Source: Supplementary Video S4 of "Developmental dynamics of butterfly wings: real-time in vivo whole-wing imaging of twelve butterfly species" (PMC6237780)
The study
The authors film whole wings of living butterfly pupae, from soon after pupation towards adult emergence, in nine nymphalid, two lycaenid and one pierid species, to compare how wing tissue and colour patterns develop.

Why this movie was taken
It covers the Indian fritillary, Argyreus hyperbius (Nymphalidae, Heliconiinae), chosen because the adult ventral forewing carries several small pattern elements of the same colour. Within 30 min of pupation the right forewing was lifted with forceps, and the exposed forewing and hindwing surfaces were covered with transparent plastic wrap. The wing of interest is the ventral forewing, the lifted flap at upper left. There is one panel, one animal, and no stain or fluorescent marker: colours are natural, photographed with a digital SLR camera and close-up lenses. Recording began within 1 h of pupation, with one image per minute. No clock or scale bar is visible in the frames supplied.

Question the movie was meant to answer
How do the size, edges and appearance of the living forewing change during pupal life, and where and in what order do colours appear on it?

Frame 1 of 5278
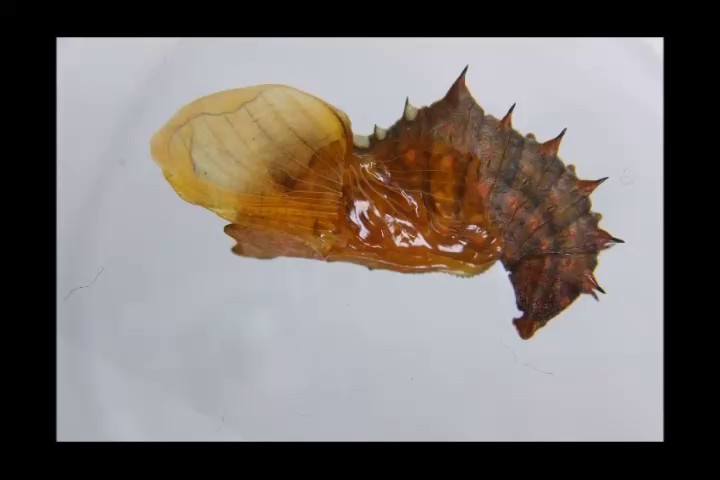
The fritillary's forewing is a living, two-layered epithelial sac, not yet a patterned wing. It is joined to the thorax at its hinge, supplied with oxygen by air-filled tracheae and bathed by haemolymph in the channels (lacunae) between its layers. In other butterflies, single cells of this sheet become scale and socket cells, each scale cell grows one flat scale, and pigments fill the scales late in pupal life, with different colours maturing at different times. The tissue beyond the bordering lacuna normally dies, which cuts out the adult wing edge. Lifting the flap exposes its ventral face, so the movie can test how the wing changes in size and outline and where its colours first appear.

The wing is at the start of this programme. The blade is pale and translucent, with no adult pattern element visible. Darker lines mark the developing veins and lacunae, and a line running inside the edge probably is the bordering lacuna, with a broad peripheral rim still outside it. Fine pale threads fanning from the hinge and across the exposed hindwing are probably tracheae. The brown patches near the base lack scale-pattern form and may be underlying tissue seen through the blade. The abdominal cuticle is already dark, whereas the normally covered surfaces remain soft and glossy.

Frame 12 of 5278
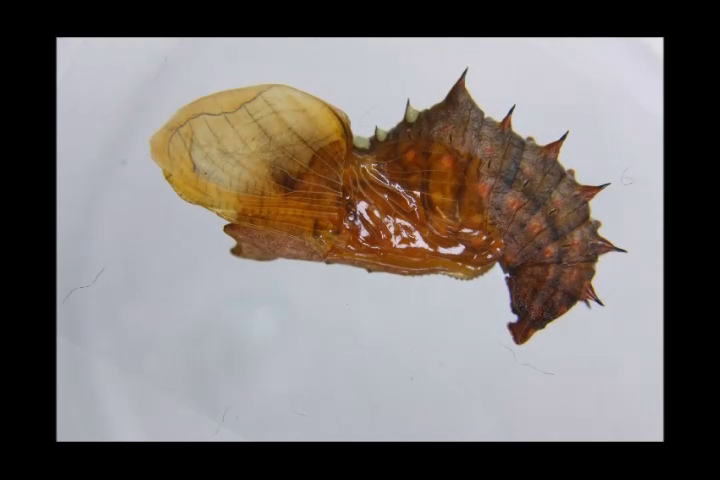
The pupa moves its body while its forewing stays in its early, unpatterned state. The hind abdominal segments curl slightly toward the underside. The tail tip and hindmost spines shift most while the front abdominal spines barely move, so the body is bending at its joints rather than sliding as a whole. Most of the shift is complete by about halfway through the interval, and the new posture is then held. Intersegmental muscles probably drive this, as in other pupae whose abdomens keep a few flexible joints. The bend may also push haemolymph forward, but no flow into the wing is visible.

The forewing keeps its size and outline, and its bordering lacuna still runs inside an intact rim. If every one-minute image was kept, only about 11 minutes have passed, too little for scale pigmentation. The basal brown patch looks darker and more sharply bounded, but the veins and abdominal markings gain contrast too, so focus or exposure may contribute.

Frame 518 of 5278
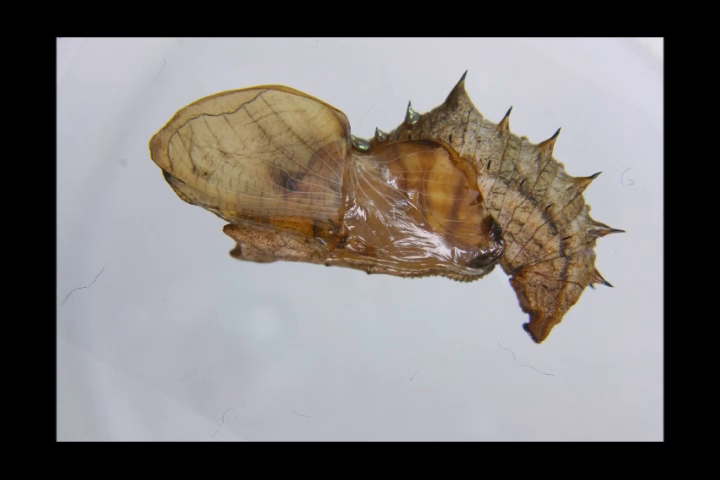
The pupa is finishing its outer shell while its forewing stays unpatterned. Over about 8 hours, if one image per minute was kept, the abdomen turns from dark red-brown to opaque tan-grey, mostly in the first half, and its reddish spots fade. New cuticle is probably thickening and sclerotizing, hiding the tissue beneath. The first note's "already dark" abdomen was therefore not its finished colour. The pale bumps at the front dorsal spines turn shiny, perhaps as reflective cuticle layers form, as in other nymphalid pupae.

The tail has swung back by early in the interval, so the earlier curl was not held.

The forewing keeps its size, rim and bordering lacuna, but loses its yellow cast and gains a browner edge, probably tanning of its thin pupal cuticle. A small dark spot appears on the forewing's costal margin almost at once and grows along it. Blackening at the rear of the exposed hindwing area follows only around mid-interval, then spreads. These edge patches suggest phenoloxidase melanization of damaged or drying tissue, not scale pigment.

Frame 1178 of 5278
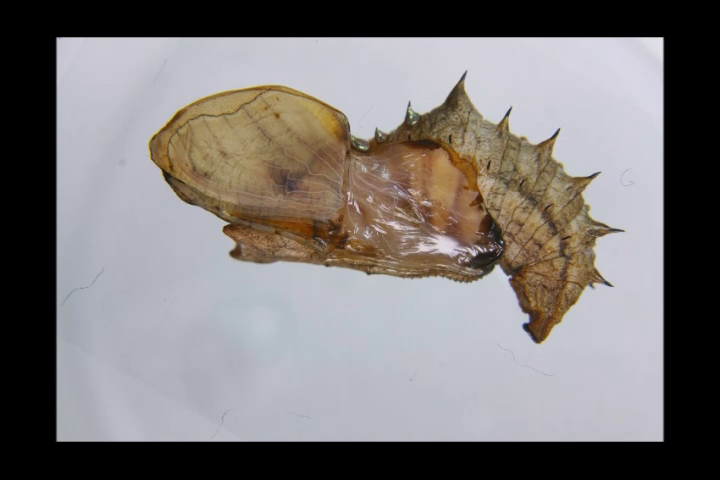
The forewing tissue is beginning to draw in from its margins before any colour pattern appears. By about mid-interval a yellow crescent opens at the basal dorsal corner, the base of the hind margin, and its inner boundary then moves into the blade. At about the same time a faint pinkish edge starts moving inward along the costa and apex, leaving a paler strip behind it. One of the two epithelial layers is probably withdrawing ahead of the other; in a lycaenid butterfly the ventral and dorsal layers shrink separately and have different sizes for a time (PMC8320941). Haemolymph or haemocytes collecting at the moving edge could add to the yellow. The outline holds because it is that of the pupal cuticle.

Tracheae fanning from the hinge are mostly smooth at first, become clearly wavy by about mid-interval and stay so across both exposed wing surfaces. Slack of this kind fits tissue shortening, since tracheae also loosen in that lycaenid while its wing layers shrink.

The exposed hindwing turns steadily from clear amber to milkier pink-cream, blurring the bands beneath. The epithelium may be thickening, or underlying fat body or haemolymph may be changing. Small brown specks appear near the forewing's hind margin, and rear-edge blackening spreads only modestly, fitting local wound responses.

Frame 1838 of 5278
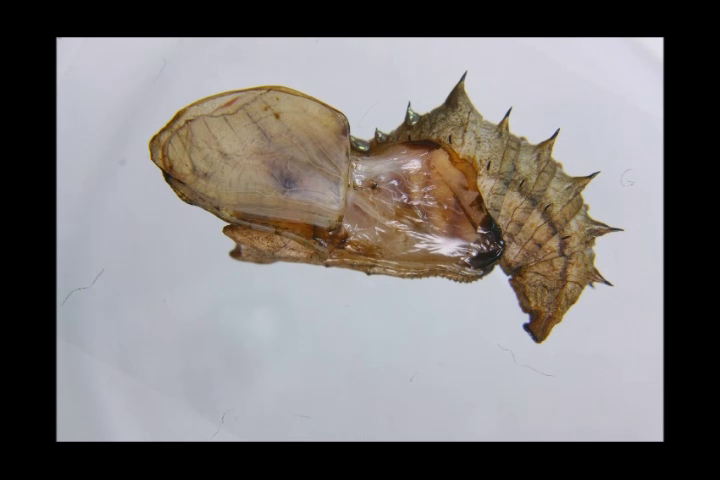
The forewing tissue withdraws from its pupal cuticle and then starts to return, while the cuticle keeps its outline. Early in the interval the edge pulls away at the base of the hind margin, leaving a clear strip, and the yellow crescent disappears as that edge passes in. This corner is withdrawn most about a third of the way through, then refills by about two-thirds. The tornus and outer margin follow, starting at about a third. The outer edge retreats by roughly 6-7% of wing length, is furthest in at about three-quarters, then begins to move back out. Near the apex it passes inside the line of the bordering lacuna. The line stays visible across cleared areas, so it is at least partly imprinted in the cuticle. Reddish streaks along the outer margin are the gathered edge of the moving tissue, perhaps with trapped haemocytes. In a lycaenid, both wing layers likewise shrink inward to remodel the margin before re-expanding (PMC8320941).

On the hindwing, the pale tracheae gather into broader, fold-like strands near the hinge and a whitish sheet forms dorsally, mostly late. A dark oblique line sharpens near its rear, and amber tissue shows more clearly. Contraction would explain this, but drying or loosening from the wrap could look similar. A hindwing speck appears early, darkens and persists, fitting local wound melanization.

The blade stays unpatterned.

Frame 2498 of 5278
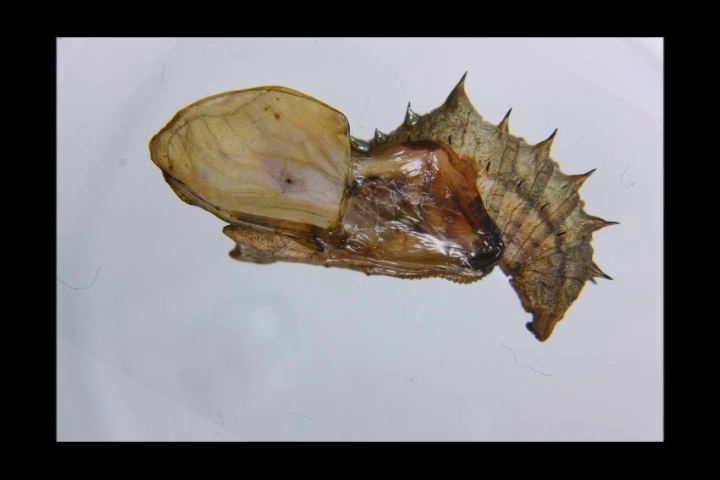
The forewing tissue re-expands toward its cuticle and turns from a clear sheet into a cloudier one, still without adult pattern. The reddish outer edge moves outward through the clear strip, with one brief pull-back about a third of the way through. By the end it lies beyond the old line of the bordering lacuna and has closed much of the gap, while its red tint fades. In a lycaenid, the two layers match in size and join before expanding together (PMC8320941), and the same may be happening here. The old lacuna line is then not the final tissue edge.

The blade grows creamier and yellower, mostly from mid-interval, and its basal tracheae blur into broad pale bands while distal veins stay visible. Joined layers and early, unpigmented scale growth could scatter light this way, but single scales are not resolved. The diffuse basal shadow shrinks to a dark dot with a mauve halo by mid-interval; clouding tissue may be hiding the body beneath, with the dot perhaps a local wound.

The exposed hindwing turns from amber to deep brown, with dark patches near its hinge by about mid-interval. It does not whiten, unlike the exposed hindwings of two other nymphalids filmed in this study, so melanization and drying of damaged tissue are likely. Its dorsal whitish sheet narrows to a tan strand, consistent with continued contraction.

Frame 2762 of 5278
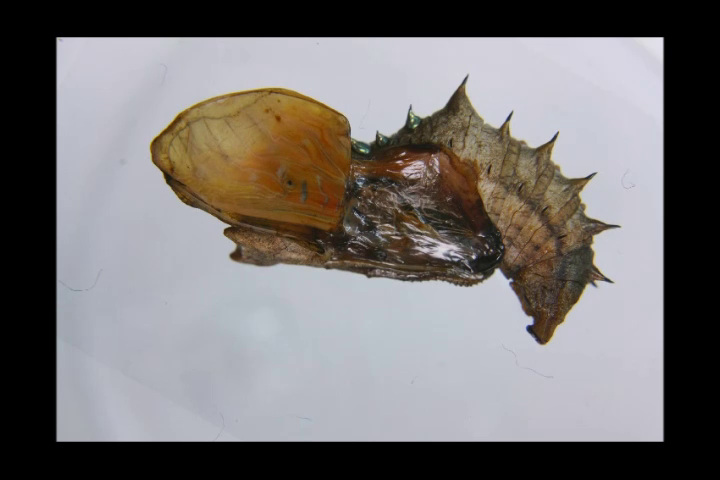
The forewing now appears to be making adult scale pigment, beginning at its base. Faint orange appears near the hinge about halfway through the interval, then deepens and spreads fast in the last third, while the apex stays yellowish. Adults have a red-orange basal ventral forewing, and nymphalid orange is usually ommochrome. Scale cells there are thus probably switching on pigment synthesis, which also favours scale growth as the cause of the earlier clouding.

Small areas are left out of the orange. A bar and wavy lines stay whitish, and the bar then turns dark grey late. It is probably a discal-cell element whose scales skip orange and melanize later, as in other butterflies. Oxidized haemolymph could also look orange, but would not readily leave such sharp exclusions.

A hind abdominal segment darkens to grey dorsally just before mid-interval, perhaps as adult cuticle or bristles pigment beneath the shell. The exposed hindwing darkens towards black-brown and its dorsal strand reddens; pigmentation and tissue damage cannot be separated.

Pigment about 46 hours in would be early: another nymphalid colours about five days after pupation (PMC3931798). Two other species in this study reach emergence in about 4,900-5,140 frames, only 82-86 hours at one per minute. The frames are probably more than a minute apart, making the earlier elapsed times too short.

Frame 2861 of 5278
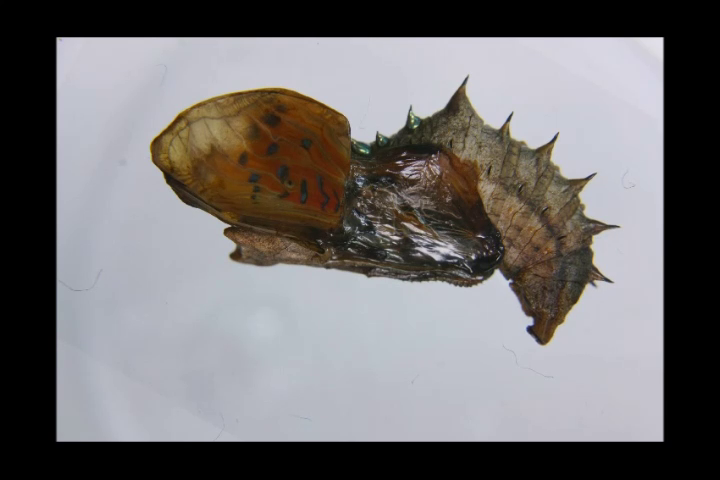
The fritillary's forewing scales are now filling out the black elements, as scattered spots darken within a deepening orange field. The discal bar noted earlier goes black first, followed by the wavy element nearer the hinge and the mark at the far end of the discal cell. Spots farther from the hinge turn grey by mid-interval, then near-black, while those near the hind and outer edge darken last. Melanization thus advances broadly outward, as orange did. Each spot darkens in place, so its scale cells were probably specified long before and are now supplying melanin precursors and oxidizing enzymes. Repeated, sharply bounded spots argue against wound melanization.

The orange spreads, but stops short of the cream subapical area, whose borders brown late. Fine striations along the margin may be growing fringe scales.

One correction: at least one of the "wavy lines" left out of the orange was a future black element; the longer lines still pale probably are tracheae.

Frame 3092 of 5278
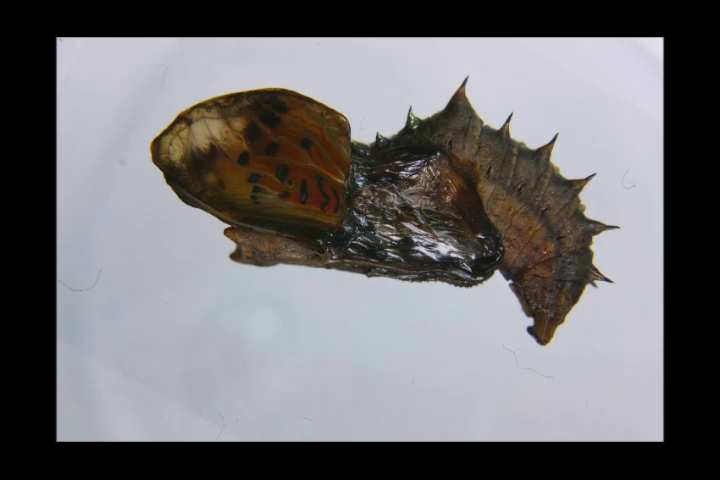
The fritillary's forewing is now melanizing its apical half, while the black spots nearer the base finish maturing. The spots nearest the hind and outer edge go from grey to near-black by about mid-interval and remain fixed in place, consistent with scale cells specified in advance. Blue-grey cell marks turn fuller black, probably as melanin builds up and masks light scattered by less pigmented scales.

Brown spreads and deepens mostly before mid-interval on both sides of the cream subapical area, whose border becomes sharper. A small pale spot persists inside the brown patch, so its scales may be following a separate white or late-pigment programme. Adult females carry a white subapical band against a dark apex; this animal may be female, but the pattern is unfinished.

Late on, the abdomen darkens and its shiny dorsal bumps dull. Adult cuticle may be pigmenting beneath or separating from the pupal shell, though lighting could contribute. The forewing outline still shows no expansion.

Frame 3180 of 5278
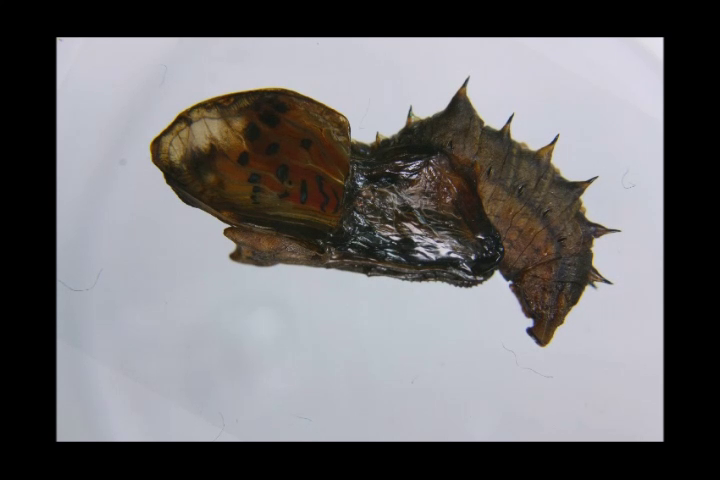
The fritillary is probably nearing the end of its pupal stage, with the shell changing while the forewing finishes melanizing. The green glint on the front dorsal spine bases fades mostly in the first half and is replaced by dull amber-brown. In other nymphalid pupae such shine comes from hydrated layers within the cuticle. Here those layers are probably being digested by moulting fluid or drying out, and since the background stays about equally bright, dimmer lighting is an unlikely cause. The abdominal spines shift slightly outward while the tail tip barely moves, so the segments may be stretching a little, but no adult is seen breaking free.

On the forewing, the orange field gradually turns browner, and brown encroaches on the cream subapical area, where veins now stand out as dark lines. Melanin is probably still building up in the surrounding scales, though drying tissue could also darken. The black spots keep their places, and the wing outline is still not expanding.

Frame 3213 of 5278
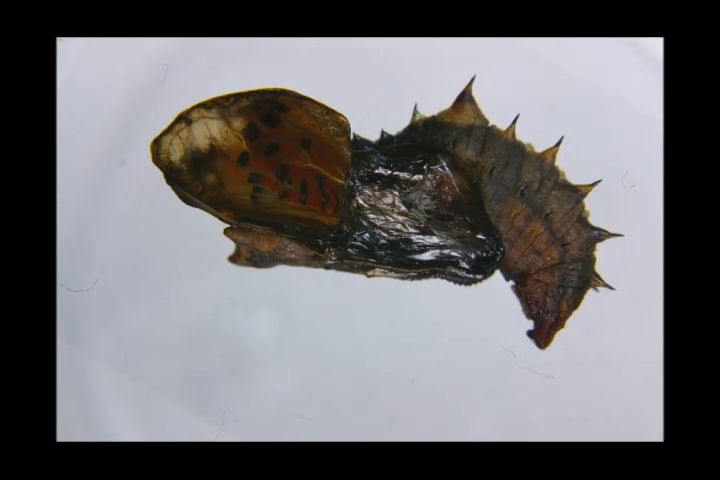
The fritillary inside the shell is still alive and moving. Its abdomen swells and stretches, with the tail swinging toward the underside by mid-interval and a dark slit opening briefly between front segments. It then draws back almost to its starting posture, leaving the front abdominal spines slightly displaced. A reversible change like this points to muscle and haemolymph pressure rather than passive drying. It may be an early emergence effort, but no split or escaping adult is visible.

The large front spine base turns from opaque grey to translucent amber at the height of the stretch and stays so. Adult tissue has probably pulled away there, leaving an empty shell that light passes through. The hindmost segments end redder, perhaps from shifted body fluid.

Green glints return at some front spine bases, so the earlier idea that their reflective layers were being digested looks too strong; changing hydration or viewing angle could explain the fading.

The forewing keeps its spots, cream subapical area and outline, so it is not expanding.

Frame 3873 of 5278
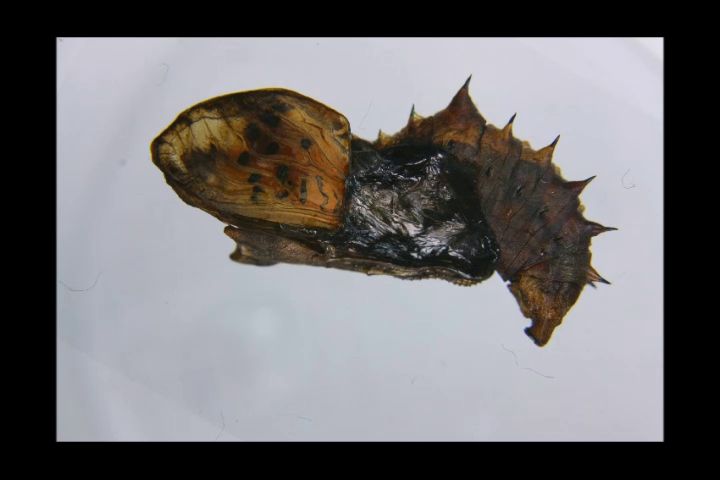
The forewing is probably drying beneath its pupal cuticle, with air replacing fluid around the finished scales. The dark red-brown base lightens to opaque orange. The change starts at the basal dorsal corner, runs outward along pale lines by about a third of the interval, and takes in the discal marks near the hinge only late. Dry scales scatter more light than wet ones, which also fits the discal bar and wavy mark turning greyer without moving. In other butterflies moulting fluid is resorbed before emergence, but failed development and desiccation would look similar.

The shell shows a parallel change. The abdomen reddens early and then dulls, the tail end turns tan by mid-interval, and the small front spine bases become amber late. The adult has probably withdrawn from these parts. The abdomen settles slightly, with no emergence visible.

The earlier browning of the orange was probably partly wetness, since melanin would not fade this way. The pale lines look more like folds than tracheae, and the wing outline still does not expand.

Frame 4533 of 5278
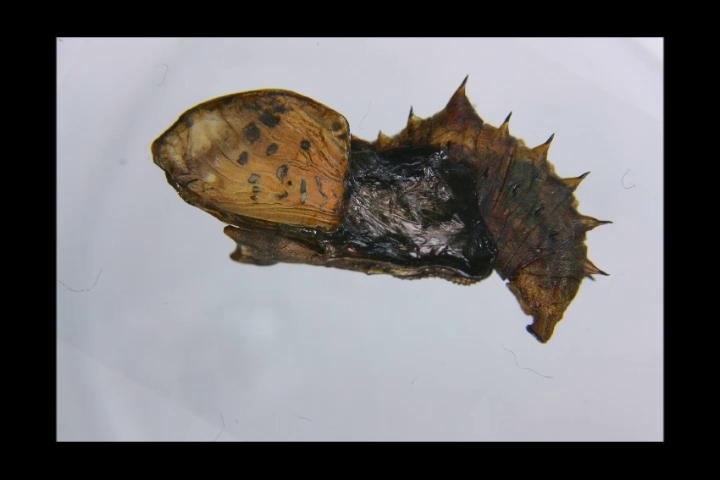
The forewing keeps drying from base to apex, with air probably replacing fluid among its finished scales. The dark wet-looking area over the central blade shrinks outward in the first half, lingering longest around the large outer spots, and is largely gone by mid-interval. The apical region then turns opaque. The cream subapical area becomes whiter and hides its veins, and the small pale spot stands out as white. Black spots stay in place but turn grey, as melanized scales would when dry surfaces scatter more light.

The brown beside the subapical area pales to tan, so the earlier reading of apical melanization was partly wrong: much of that darkness was probably wetness. The whitish band still fits a female.

The abdomen draws in slightly, its spines shifting inward, probably from water loss or relaxation. No emergence or wing expansion is visible. Similar paling is part of normal development: in two other nymphalids filmed in this study, wings pale over about 50 frames and the adult leaves straight afterwards. Here the change has taken several hundred frames with no emergence, so failed resorption of fluid and slow desiccation of a stalled adult are more plausible than normal preparation for emergence.

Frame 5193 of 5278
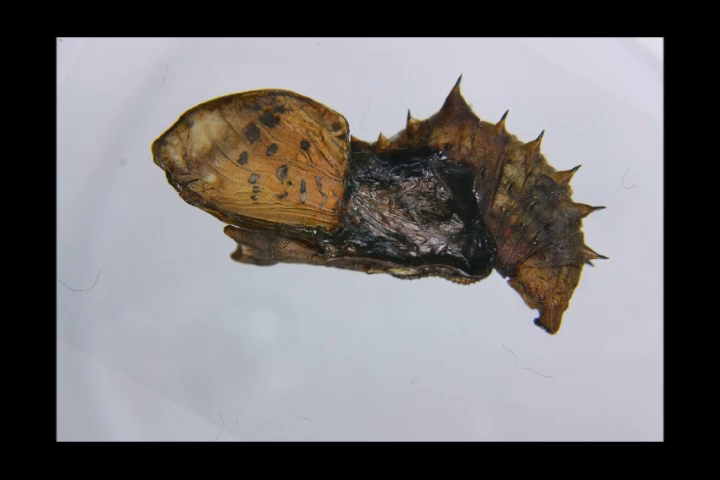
The fritillary's abdomen is probably losing fluid or contact with its pupal shell, while its forewing has stopped changing. The front abdominal segments stay dark grey for about the first two-thirds of the interval. One then turns patchy tan-yellow beside its dorsal spine, and the pale area grows toward the flank and begins to reach the next segment. Air is probably entering beneath the cuticle as the adult body shrinks away, as suggested for the tail end and spine bases. The middle spines shift gradually inward and the tail tip draws closer to the body. With no swelling and recoil like the earlier stretch, this fits shrinkage better than muscular effort.

The forewing's spots, whitish subapical area and outline hold, with only slight dulling of the orange, so pigmentation and drying are essentially complete. No shell split or wing expansion is visible, which makes a stalled, desiccating adult more likely than normal preparation for emergence, though death cannot be confirmed. The wing remains useful as a record of pattern formation, but not of adult expansion.

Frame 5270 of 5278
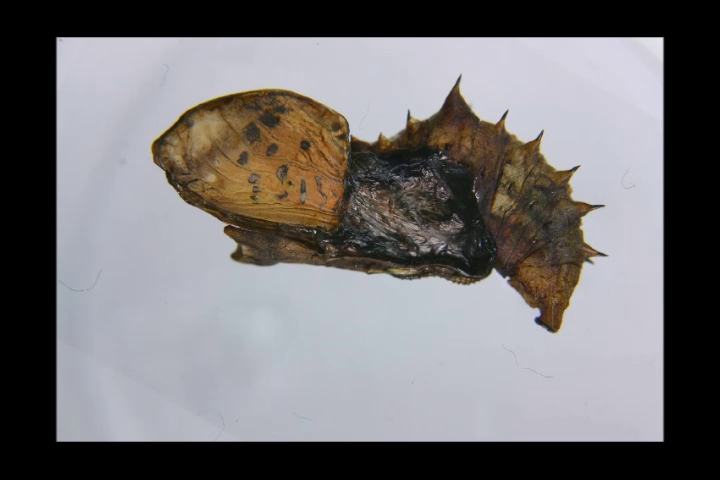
The fritillary's abdomen keeps slowly losing contact with its shell, while the forewing has reached its end state. The pale patch on the front abdominal segment grows gradually down the flank, and its lower part changes from brownish to clear tan as neighbouring dark tissue recedes. Air is probably still spreading beneath the cuticle as the body shrinks. The hind spines and tail tip draw in only very slightly, with no sudden stretch or recoil, so this segment looks passive. That fits the stalled, drying adult suggested earlier, though about 80 quiet frames cannot prove death.

The forewing's black spots, orange field, whitish subapical area and outline all hold, and no emergence is visible as the movie nears its end. For this animal, then, orange spread from the base first, black elements followed broadly outward, and the whitish area stood out last, as drying made it opaque. All of this followed an early withdrawal and return of the wing tissue edge, inside a pupal cuticle that never expanded.

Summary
The fritillary's forewing is a living epithelial sac beneath thin pupal cuticle. Its tissue first remodels its margin, then its scale cells make pigment in a position-dependent order. Frame numbers are safer than hours: two other nymphalids filmed in this study reach emergence in about 4,900-5,140 frames, only 82-86 h at one per minute, whereas a related nymphalid colours about five days after pupation (PMC3931798).

The abdominal shell turned opaque by frame 518. By frame 1178 tracheae were wavy and tissue was starting to draw in from its margins. The edge withdrew at the base of the hind margin (about 1225-1400), then along the outer margin (about 1375-1665), and moved back out toward the cuticle by about 2500. The blade clouded meanwhile, probably through joining of its layers and scale growth.

Orange, probably ommochrome, appeared at the base between frames 2498 and 2762 and spread outward. Black elements followed, the discal bar first. The abdomen stretched and recoiled before frame 3213. The wing then paled from base to apex until after frame 4200, probably as air replaced fluid around the scales. Afterwards the abdomen drew inward. No emergence was seen, so the adult probably stalled and dried.

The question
The movie answers most of this. The cuticle outline is nearly constant, but the tissue within it changes size. Its outer edge retreats by roughly 6-7% of wing length, passes inside the bordering lacuna line near the apex, then re-expands beyond that line. The line stays visible where tissue has left, so it is at least partly a mark in the cuticle and not the final edge. The hind margin moves before the outer margin. Two layers probably move separately, as in a lycaenid (PMC8320941), though which edge is ventral cannot be told. Cell death was not resolved, and adult expansion never occurred.

Colour order is clear: a translucent blade (frames 1-1838), a cloudy one (2498), basal orange (2762), then black elements advancing broadly outward (2861, 3092). The subapical area stays pale throughout and becomes opaque whitish late (4533), probably through drying rather than new pigment. Brown beside it appeared by 2861, but wetness contributed.

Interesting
1. The wing edge withdrew and returned before colour appeared (frames 1178-2498). Epithelial contraction may set the wing's size and margin inside a fixed cuticle. I am confident of the movement, less of its mechanism. Filming labelled ventral and dorsal membranes, with and without actomyosin inhibitors, would test it.

2. The discal bar was left out of the orange before it blackened (frames 2498-2762), about 100 frames ahead of the outermost spots. Its scale cells may have been committed to melanin before any pigment showed. I am fairly confident of the order, less of the cause. Staining wings of staged pupae for melanin-pathway and ommochrome genes would test it.

3. Black spots greyed and the subapical area whitened without moving (3213-4533). Air may be replacing fluid, so late colour changes can be optical. Other nymphalids in this study pale similarly over about 50 frames just before emerging; here it took many hundreds, suggesting fluid removal failed. I am moderately confident. Rewetting dried wings while measuring reflectance should restore darkness and translucency.

